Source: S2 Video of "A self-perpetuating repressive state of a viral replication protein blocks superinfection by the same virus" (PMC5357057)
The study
The authors introduce modified viral genomes (replicons) and viral proteins into Nicotiana benthamiana leaf cells with Agrobacterium, and ask how a virus already in a cell affects a second copy of the same virus. They focus on p28, one of the two viral replication proteins.

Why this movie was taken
It goes with a confocal experiment on where p28 is found in cells. Leaves received three main constructs, plus p19, a suppressor of RNA silencing. G11-p28 is p28 with a small piece of GFP at its N-terminus; G1-10 is the rest of GFP. Green appears only where the two combine, so it reports G11-p28. The third, TCV_sg2R, is a replicon encoding untagged wild-type p28; it makes mCherry (red) only if it replicates. Red is not attached to p28. Single merged view of several leaf cells; no clock or scale bar. The frame interval is not given; the file has about 20 distinct images, each repeated.

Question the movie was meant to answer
In leaf cells given the replicon, how is the green p28 signal distributed, and does its position or form change over time?

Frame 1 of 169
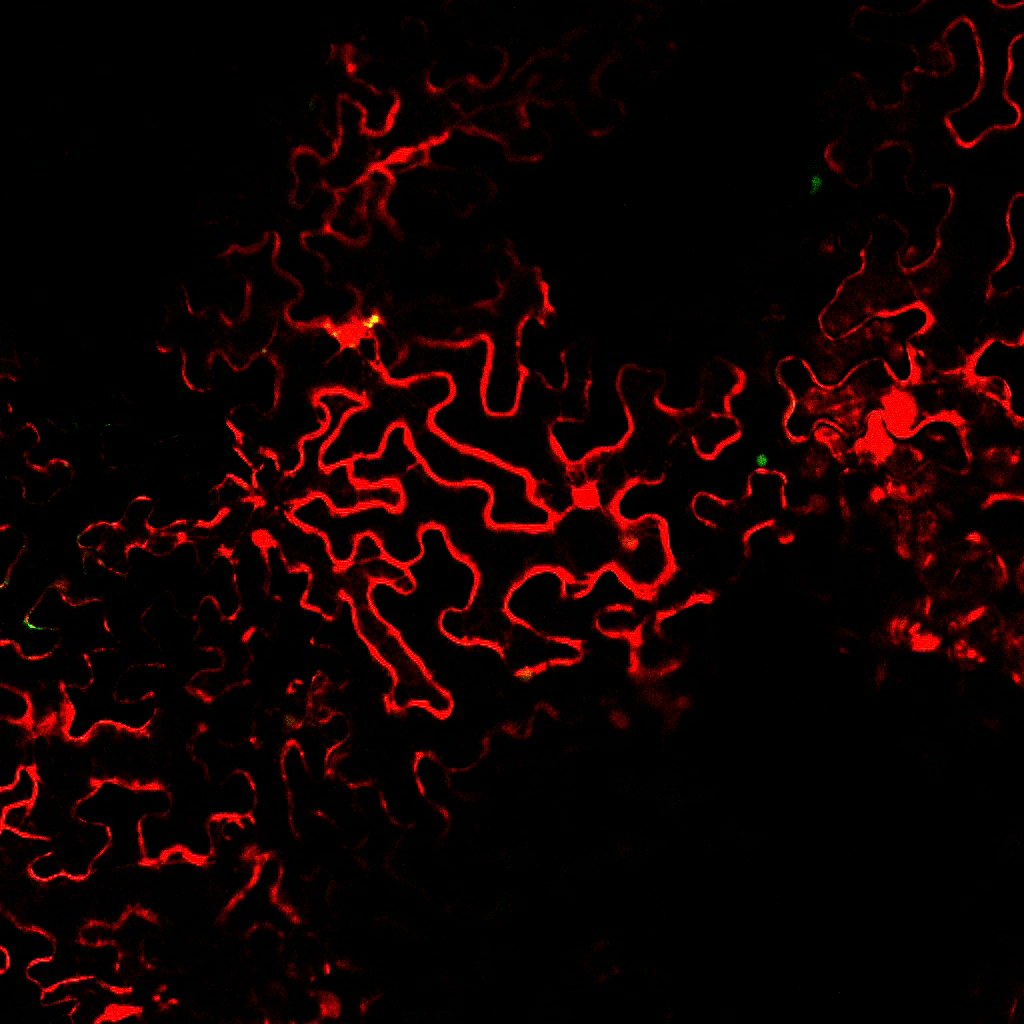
Epidermal pavement cells of the leaf are running turnip crinkle virus replication. In TCV generally, genomic RNA is translated into p28 and, by readthrough of its stop codon, p88, the polymerase; together they copy the RNA and produce subgenomic messages. Here mCherry comes from the replicon only after such copying, so it marks cells where replication has succeeded, while untagged p28 from that replicon stays invisible. The visible p28 is the separately supplied G11-p28, seen only where G1-10 completes GFP. The experiment asks whether p28 in replicating cells stays spread out or gathers into bodies, and whether those move or change.

Many cells are already well into replication: mCherry fills the thin cytoplasm that the vacuole presses against the lobed walls, and the thicker masses, with strands radiating from some, are probably nuclei and the cytoplasm around them. p28 is far sparser and not diffuse like mCherry. In one strongly replicating cell it forms a bright cluster of a larger and a smaller lobe on one side of the presumed nucleus, with a few small spots on the other; elsewhere it appears as a short streak at a cell margin and two dimmer patches where mCherry is weak or absent. A fainter body lies among the strands of the central replicating cell, probably p28 too, and traces line a short stretch of the neighbouring group's margin. Such bodies could be p28 aggregates or p28 on clustered membranes; one frame cannot distinguish these, or show whether they move.

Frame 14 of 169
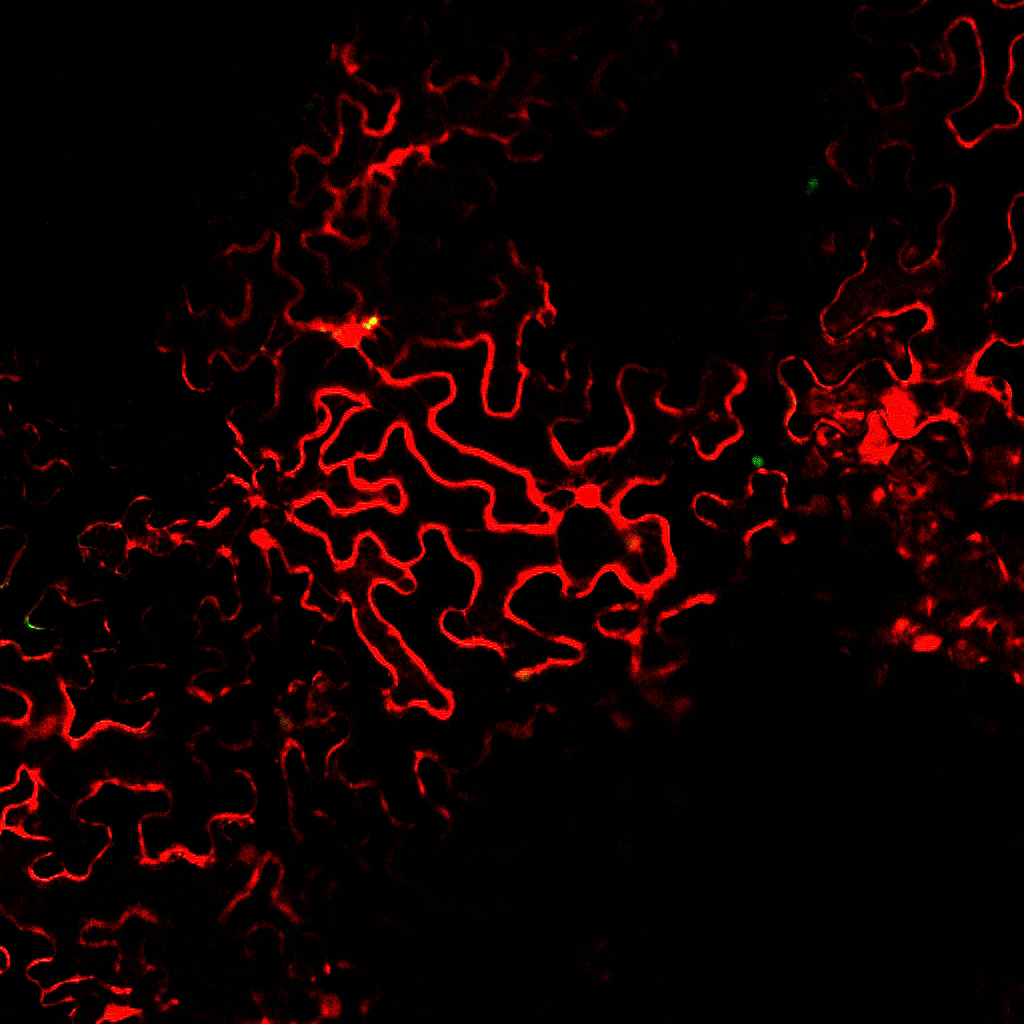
P28 stays in the same few compact bodies while the cytoplasm around them keeps rearranging. The bright bodies beside the presumed nucleus keep their place and roughly their form, as does the streak at the cell margin. The two dimmer patches only wobble, by less than their own width, without clear travel. No new p28 bodies appear.

The mCherry-filled cytoplasm is more mobile. Strands beside the nucleus of the central replicating cell open into small loops, and a cytoplasmic mass in a neighbouring cell group becomes more lumpy. This is probably actin–myosin streaming, which suggests these cells are alive and that p28's stillness is not simply a halt in cytoplasmic motion. The bodies may be too large to be carried along, or held by membranes or the cytoskeleton; stable aggregates and anchored replication membranes both remain possible. With no known frame interval, this shows persistence only over a short stretch, and says nothing of how the bodies formed.

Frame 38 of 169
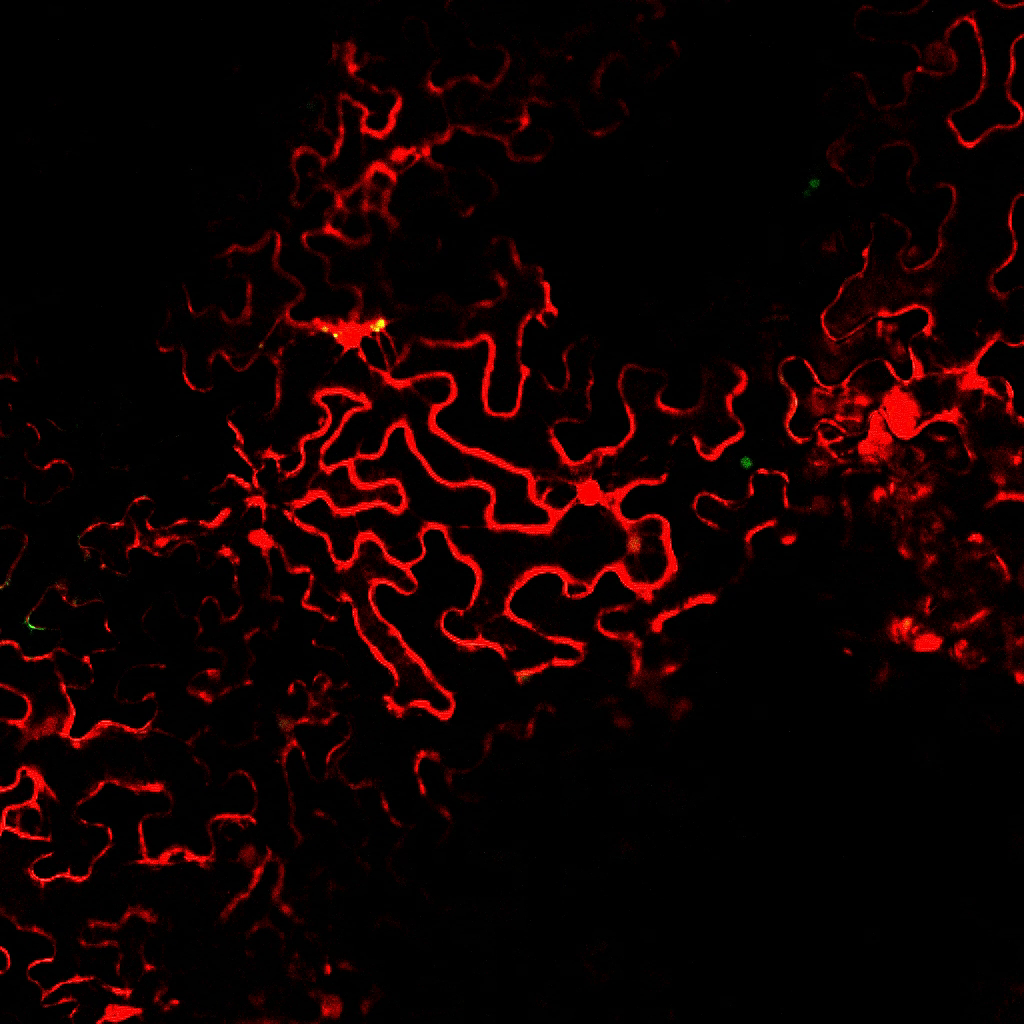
P28 remains in compact bodies, but they are not fully fixed. One dim p28 patch, in an area with little mCherry, shifts by about its own width, mostly late in the interval, while nearby cell outlines stay put, so this is movement inside the cell rather than leaf drift. This weakens my earlier suggestion of stillness: the bodies can probably be nudged by streaming or by whatever membrane holds them.

In the strongly replicating cell, the main p28 cluster moves slightly outward from the presumed nucleus, and small p28 spots become clearer on the opposite side. The surrounding mCherry-filled cytoplasm spreads into finer strands at the same time, so existing bodies were probably rearranged or brought into focus; new assembly isn't shown. The streak at the cell margin persists.

No body disperses into the cytoplasm, even as the strands around the central cell's nucleus are remodelled. p28 thus keeps its condensed form while its position can change, which fits either mobile aggregates or loosely tethered membrane clusters.

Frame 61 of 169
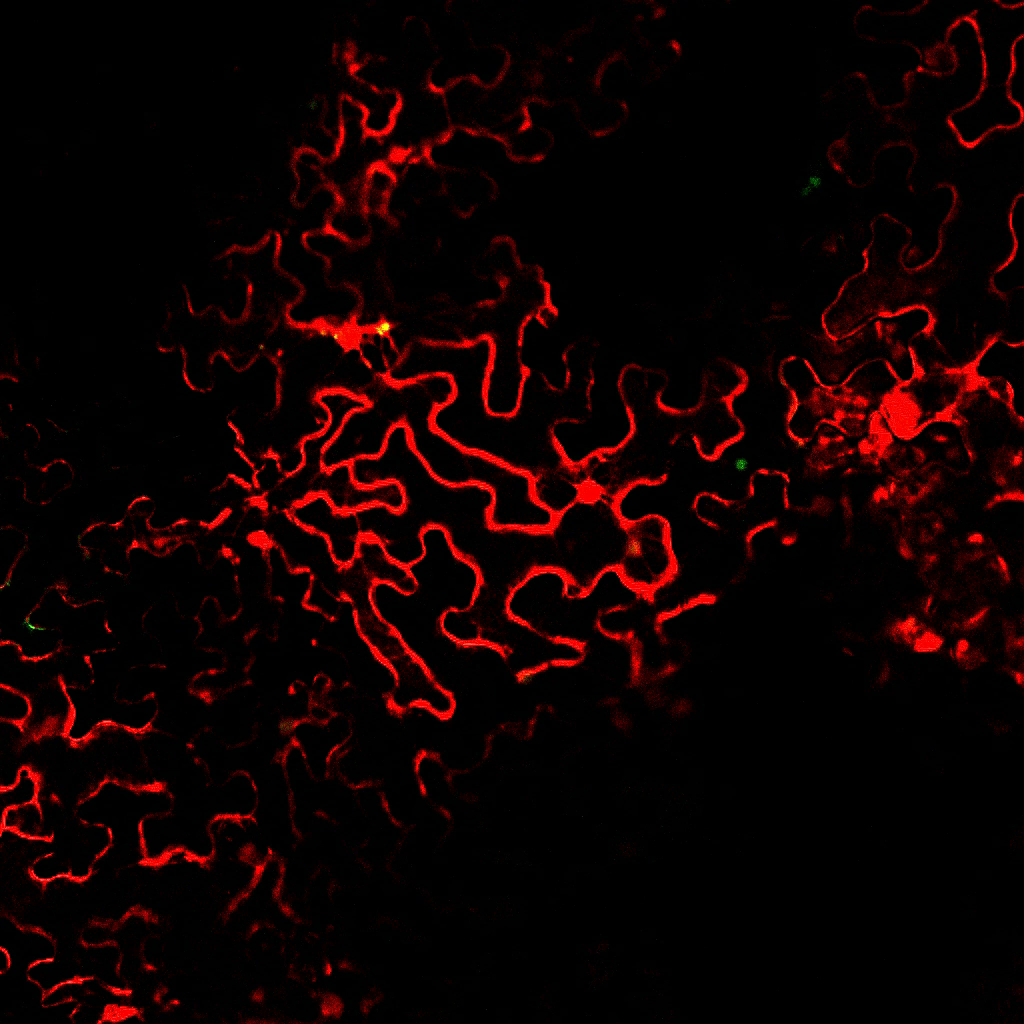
P28 is still held in compact bodies that shift without dispersing. In the strongly replicating cell, the main cluster stays attached to the cytoplasm beside the presumed nucleus and edges about half its width further outward, as in the previous interval. The small p28 spots on the opposite side, which had become clearer before, now fade; they probably drifted out of the focal plane, which fits my earlier doubt that they were newly assembled. The dim p28 body that moved before shifts again by about half its width, in the same direction as its last step. Only one new image was recorded here, so it cannot show a pause, but two steps the same way hint at slow drift rather than random jostling.

Around these bodies the mCherry-filled cytoplasm keeps reorganising. A fine strand spanning the vacuole of the central cell disappears from view, and the lumpy cytoplasm of the neighbouring group changes its pattern of gaps. The cytoplasm thus remains active, probably through actomyosin. In leaf cells of this species, inert protein inclusion bodies are carried passively by such streaming (PMC4591342), so p28 bodies could move this way without motors of their own. None of this separates protein aggregates from clustered membranes.

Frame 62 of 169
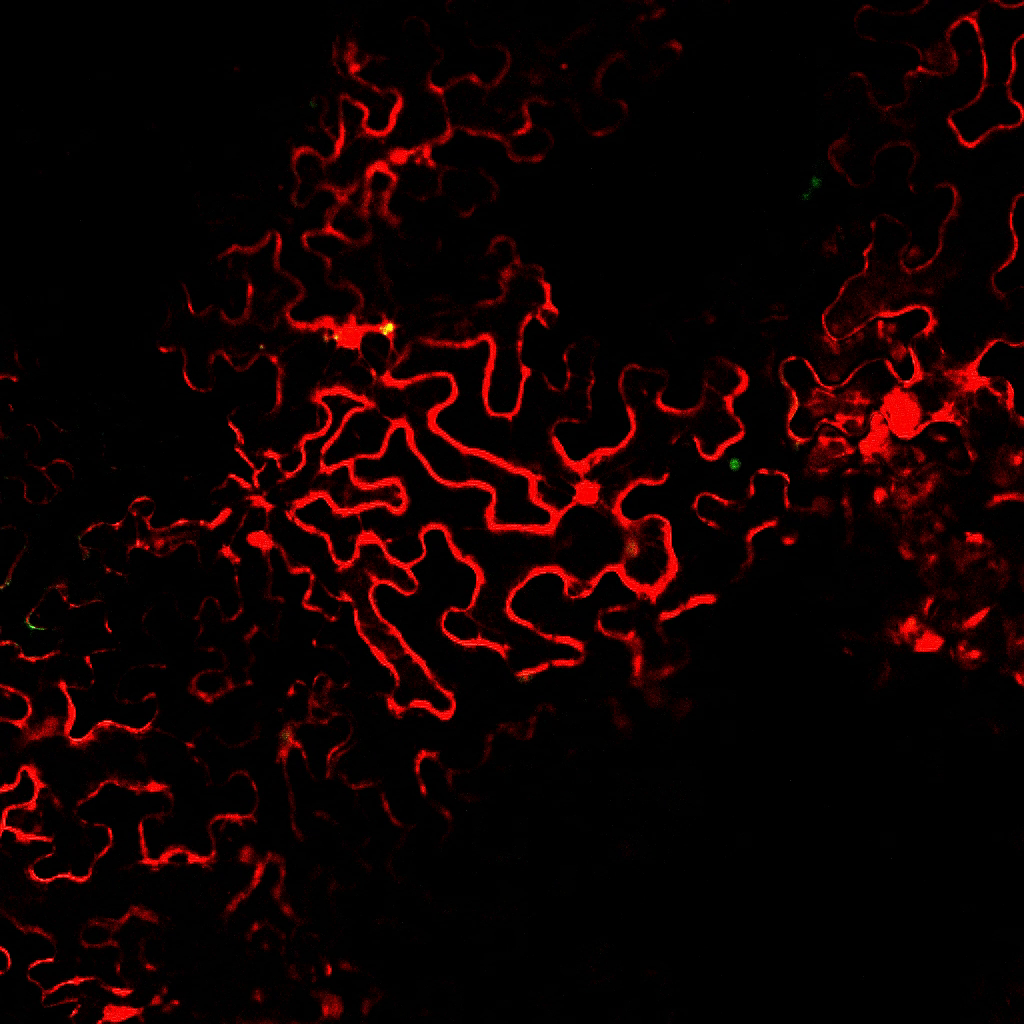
P28 bodies move in small jumps while staying condensed. Between these two successive recorded images, the dim p28 body in the area with little mCherry shifts by most of its own width, keeping its rounded form while the neighbouring cell outlines hold still. It goes the same way as in its two previous steps, so the motion now looks like sustained drift. The main p28 cluster beside the presumed nucleus of the strongly replicating cell moves slightly outward, the two small spots on the nucleus's other side draw a little closer together, and the streak at the cell margin stays put.

The mCherry-filled cytoplasm rearranges in the same step. The gaps beside the strongly replicating cell's presumed nucleus change shape, and the lumpy cytoplasm of the neighbouring group shifts its bright masses below its presumed nucleus. Streaming is probably carrying the p28 bodies as cohesive units, though slow motor-driven transport isn't excluded. No p28 visibly spreads into the surrounding cytoplasm.

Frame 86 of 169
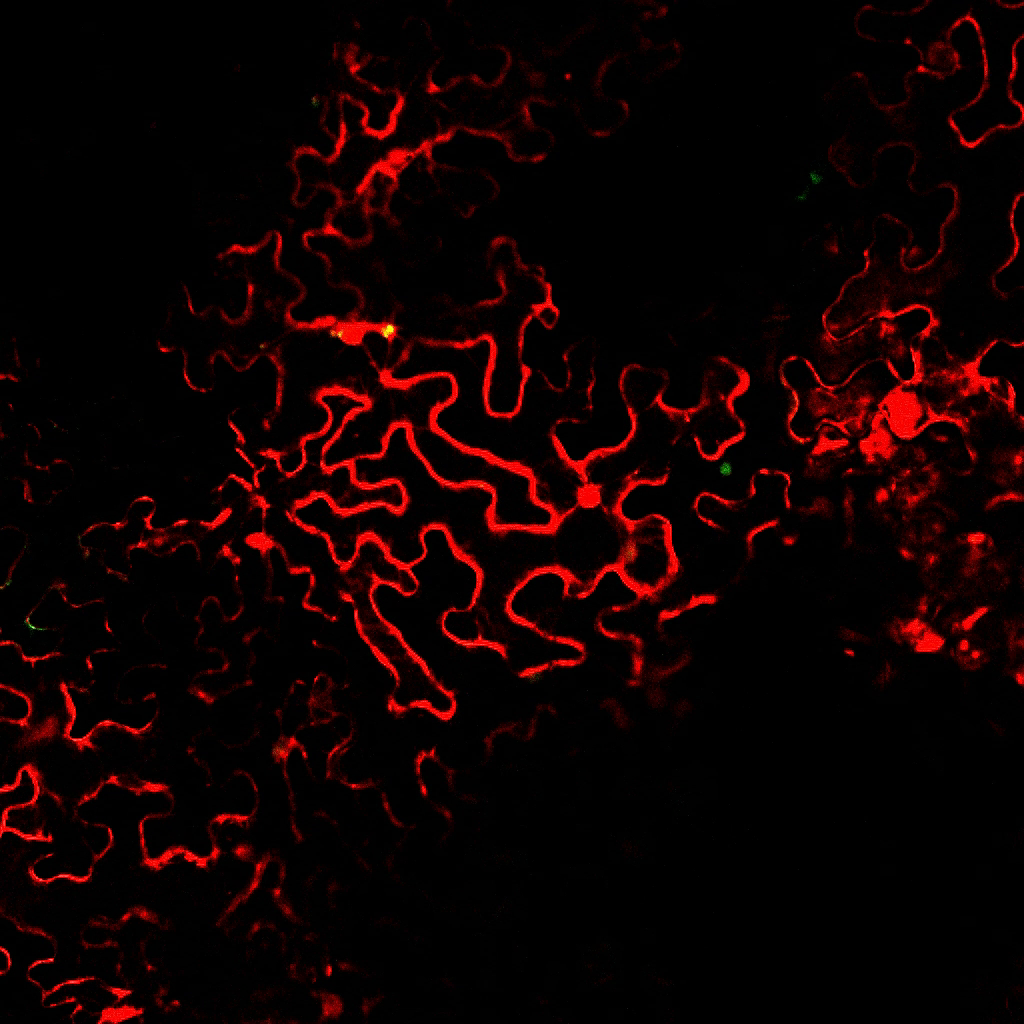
P28 bodies are still being shifted about as intact units, and the dim rounded one keeps drifting the same way. Where mCherry is sparse, it moves about its own width in two successive steps, away from the large presumed nucleus of the neighbouring cell, while adjacent cell outlines hold still. It has now covered more than three of its own widths since frame 14. Slow drift with the streaming cytoplasm, or weak motor-driven transport, could both produce this; too little mCherry surrounds it to show which.

In the strongly replicating cell, the main p28 cluster barely moves at the end of its mCherry-filled bridge from the presumed nucleus, while the strands that join nucleus and cluster to the cell margin are redrawn around it. On the nucleus's other side, two small p28 spots approach each other until they almost touch. Elsewhere, the dimmest patch has a small companion spot that lies a little further from it. The marginal streak persists, somewhat dimmer than at the start. In the neighbouring group, the cytoplasmic mass reshapes into an elongated band. Bodies in different cells thus differ in mobility, perhaps through differing size or tethering, but none visibly dissolves.

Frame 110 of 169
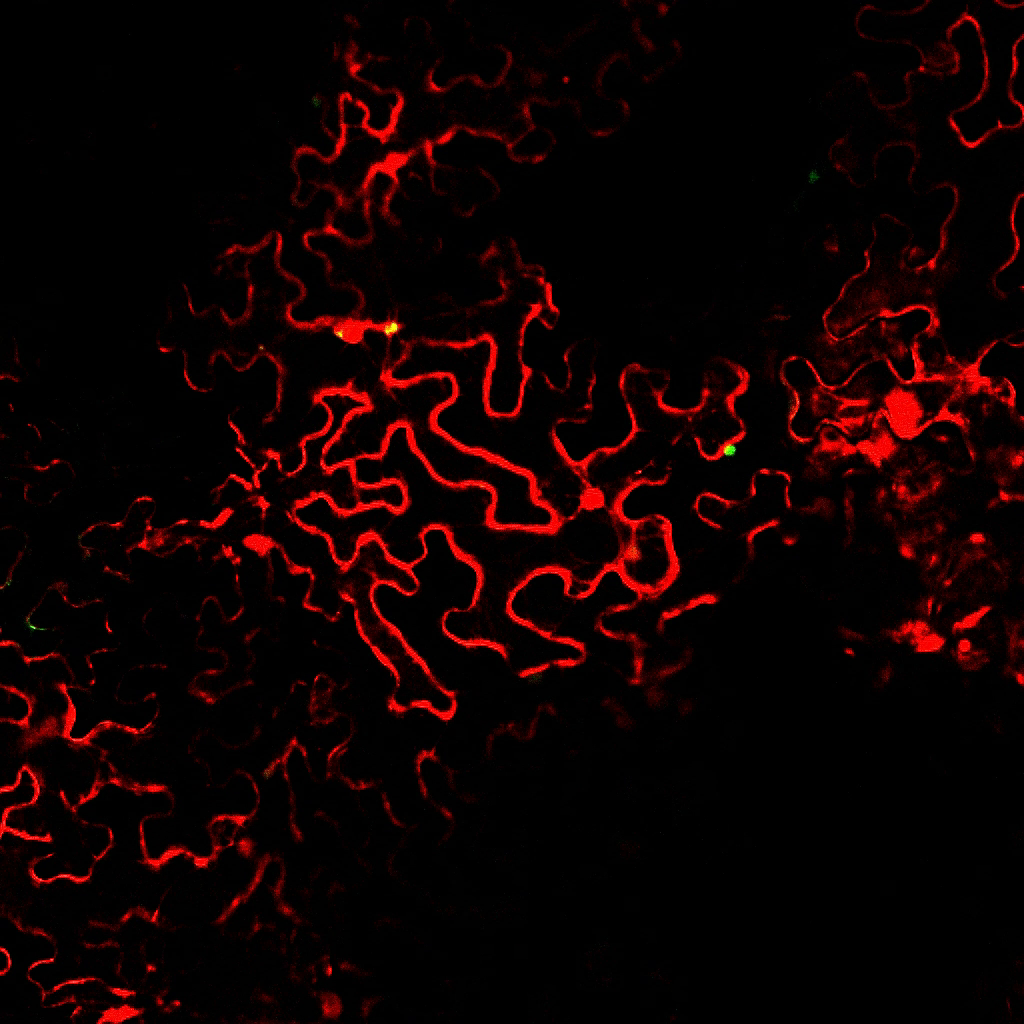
The most mobile p28 body makes its largest move so far, ending against the cytoplasmic margin of a replicating cell's lobe. It first edges further along, already bending toward the lobe; in the last recorded step it moves almost two of its own widths to the lobe, where it stays compact, looks brighter and partly overlaps mCherry. The straight drift did not persist, and the change of course fits carriage by cytoplasmic streaming better than steady transport, though a brief motor-driven run remains possible. It brightens over both steps, probably by rising into the focal plane rather than by gaining p28. Overlap alone cannot show which side of the wall the body lies on, so it may not belong to the mCherry-filled cell.

In the strongly replicating cell, the two small p28 spots beside the presumed nucleus give way to one brighter spot that stays in place through the interval. Because they had been closing on each other and their combined signal is roughly kept, they probably met there, though one may simply lie over the other. The main p28 cluster across the nucleus moves only slightly and the marginal streak stays put, while fine strands appear around the central cell's presumed nucleus. p28 bodies thus differ in mobility, and none visibly disperses.

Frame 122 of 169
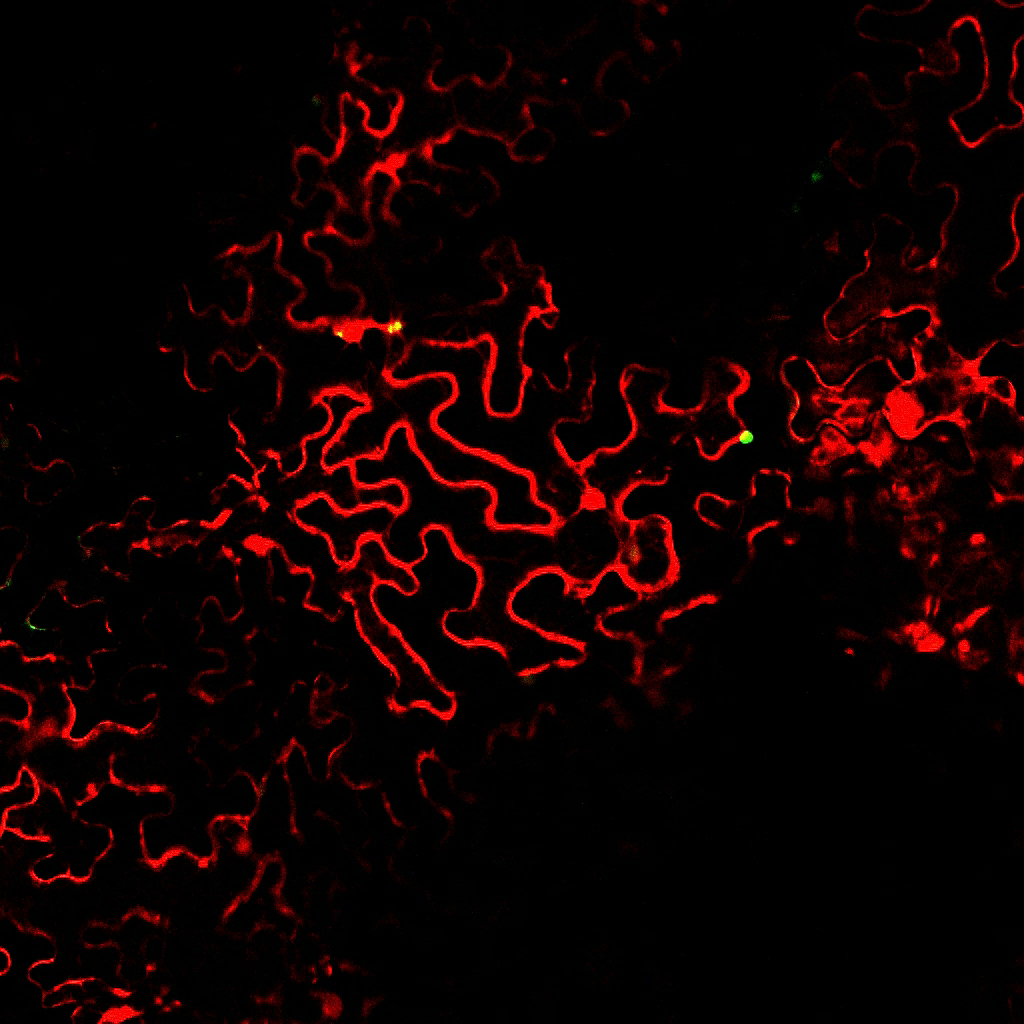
The most mobile p28 body now travels along the edge of the replicating cell's lobe, moving almost two of its own widths while staying round and looking somewhat larger. The lobe itself holds still, so the body is probably being carried in thin cortical cytoplasm between vacuole and wall, by streaming or along actin. I called its change of course a break from its drift; following the cell's contour may explain this part of the path better. Only a small part of the body lies over the lobe's mCherry-filled rim; most of it projects outward into the area without mCherry. It therefore more likely lies in the neighbour's cytoplasm, pressed against the same wall, though some mCherry signal over the body leaves residence in the replicating cell possible.

The main p28 cluster shifts only slightly outward from its presumed nucleus and keeps the form it had from the start, a larger lobe with a smaller one attached, so nothing here suggests fission. The single p28 spot on the nucleus's other side persists, and the marginal streak stays put. Cytoplasmic bands in the neighbouring group rearrange again, yet p28 remains condensed: movement along the cell edge doesn't require the body to come apart.

